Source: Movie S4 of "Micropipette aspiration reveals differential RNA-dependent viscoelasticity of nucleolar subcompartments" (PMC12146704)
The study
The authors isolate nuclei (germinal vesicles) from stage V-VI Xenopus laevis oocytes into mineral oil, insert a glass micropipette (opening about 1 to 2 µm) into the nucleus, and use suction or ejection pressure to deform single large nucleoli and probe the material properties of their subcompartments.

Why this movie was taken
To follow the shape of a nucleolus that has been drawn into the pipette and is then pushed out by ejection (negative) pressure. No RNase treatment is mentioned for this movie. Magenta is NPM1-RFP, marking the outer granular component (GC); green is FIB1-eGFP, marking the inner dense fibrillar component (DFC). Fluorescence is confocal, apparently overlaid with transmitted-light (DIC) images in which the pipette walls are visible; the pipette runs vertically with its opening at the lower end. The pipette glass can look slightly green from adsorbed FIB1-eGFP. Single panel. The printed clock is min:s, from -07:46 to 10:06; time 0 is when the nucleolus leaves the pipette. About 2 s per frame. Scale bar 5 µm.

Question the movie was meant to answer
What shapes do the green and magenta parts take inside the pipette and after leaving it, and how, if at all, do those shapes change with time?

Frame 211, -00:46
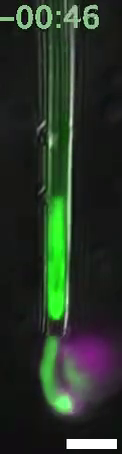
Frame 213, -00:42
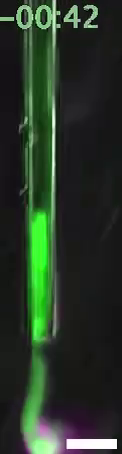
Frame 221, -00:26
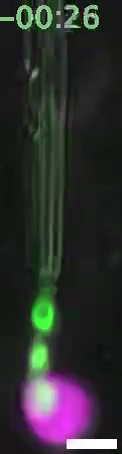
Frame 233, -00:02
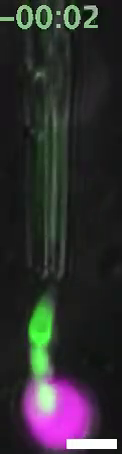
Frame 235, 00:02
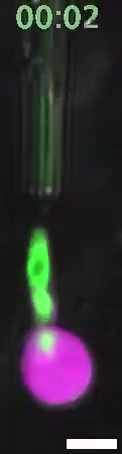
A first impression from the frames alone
The DFC thread loses its extended shape within about 12 s, far faster than the later relaxation over minutes. At -00:38 the released DFC is a continuous, slightly curved thread, at least about 11 µm long, with the second segment still to come out. By -00:26 only about 10 µm separates mouth and GC, and the DFC there is a knob, a bead and a patch in the GC. More than a thread length has been reorganised in 12 s or less. After release, a DFC rod of similar length needs minutes to shorten by half. If the fast step is real, the DFC may have two responses: fast folding, recoil or reeling in of a thin thread, and slow flow of a thick body. Simple size scaling of capillary time (2-fold in width) would not easily give such a difference. Material pushed out of focus or hidden behind the GC is the main alternative.

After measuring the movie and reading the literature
Thread's fast shortening: probably pushing plus refocusing
In one ejected nucleolus a green thread seems to collapse within seconds, but it does so while more material is being pushed out and the microscope focus is being moved, so this single event gives no good evidence for a second, fast relaxation.

This is one event in one nucleolus, filmed in a single plane with unknown pressure. The tests that would settle the cause (z-stack, stopping ejection half way) cannot be run here, and one test I could run went against simple pushing.

Just before release, the green core (DFC) lies in two pieces: a thin thread outside, bent towards the granular component (GC), and a plug still in the pipette, with a dark gap between. The first reader saw the thread vanish within about 12 s and proposed fast recoil or folding besides the slow relaxation.

The change is seen, but smaller. The thread is 5.6 µm in frames 217-219 and 3.3 µm in 222, 6 s later; then it stays at 2.6-3.4 µm until release. The larger change before 217 includes jumps of pipette and field, with the GC partly outside the frame.

Two outside causes act in these seconds. First, the plug is leaving the pipette. Measured separately, the knob's lower edge and the thread's upper end come closer in 217-220 and then move together to 222 with a constant 15-16 px gap. That is what pushing predicts. Second, focus is moved from pipette to GC: wall sharpness falls from 77 to 19. By a rough estimate 31-44% of the DFC volume leaves the section, at all three thresholds tried, and partly returns after refocusing.

Against this reading: in the best focus-matched pair, 219 and 224, the thread end recedes 26 px but the knob advances only 17 px, so the gap widens, and the thread's apparent volume falls. Tilt could do this, since the gap also changes with focus in 225-228, but some retraction or entry into the GC is not excluded. My first agreement between knob gain and thread loss was partly built in by a shared border, and I do not count it.

Intrinsic recoil remains less likely: the thread was visibly slack beforehand, and the paper's DFC values give about 80 s for viscoelastic and 240 s for capillary relaxation (values from a check, arithmetic mine).

None of four other movies opened shows an untreated DFC being ejected; S8 shows similar extrusion after RNase. The paper, the nearest work I opened, reports slow relaxation after release; the figures viewed skip these seconds. Four searches found no closer match.

Conclusion: the shortening is seen; pushing plus focus and tilt is the likeliest cause (about 70%); two intrinsic responses are not supported.

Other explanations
(a) Focus/tilt alone, thread intact out of plane: about 15%. For: timing, missing volume, gap changing with focus. Against: 224 at near-matched pipette focus still shows bead and gap; the object itself may have moved in z.
(b) Intrinsic fast recoil, or reeling into the GC patch: about 12%. For: gap widening and volume loss in the pair 219/224; the DFC has a modulus in the paper. Against: thread slack and hooked in 205-212, steady at 5.6 µm in 217-219; gap narrows or stays constant in consecutive frames 217-223; 6 s against about 80 s. Whether the slack thread held stored stress is untested.
(c) Capillary beading or break-up: about 3%. For: bead-like look; DFC necking exists (Fig. S8). Against: expected minutes; the gap is older than the event.
(d) Splice or dropped frames: not favoured; the clock advances 2 s in every consecutive frame shown. Jumps at 212-213, 216-217, 233-234 fit pipette or stage movement or the registration named in Methods.

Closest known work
PMC12146704 (opened, source): nearest. Same movie, slow relaxation after release and DFC viscoelastic values; what differs is the pre-release seconds, which it does not discuss.
PMC8514506 (opened): shear relaxation with two Maxwell components governs fusion of in vitro condensates, milliseconds to seconds. Same: two relaxation times in condensates. Differs: fusion, no ejected thread.
PMC8595643 (not opened, abstract only): Maxwell-like peptide-RNA condensates by microrheology.
Four searches found no report of an ejected DFC thread recoiling or folding. What is left as new: only an undescribed handling event, n = 1.

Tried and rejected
Knob-zone gain against thread loss: dropped as evidence because the zones share one border; replaced by separate edges, which support pushing in consecutive frames and go against it in the focus-matched pair. Whole-frame green sums: unusable (focus, lumen glow, saturation). Automatic plug-top detection jumped between edges in 200-220; plug ends were read from profiles. Tip and GC-top detection failed in 258, 259, 261 and was unstable in 234-235 and 248-261; so the earlier statement of a DFC lengthening at 233-234 is withdrawn as a measurement. Focus matching uses the pipette, not the thread. Controls: S3 is a GC plug, S2 and S5 are aspiration.

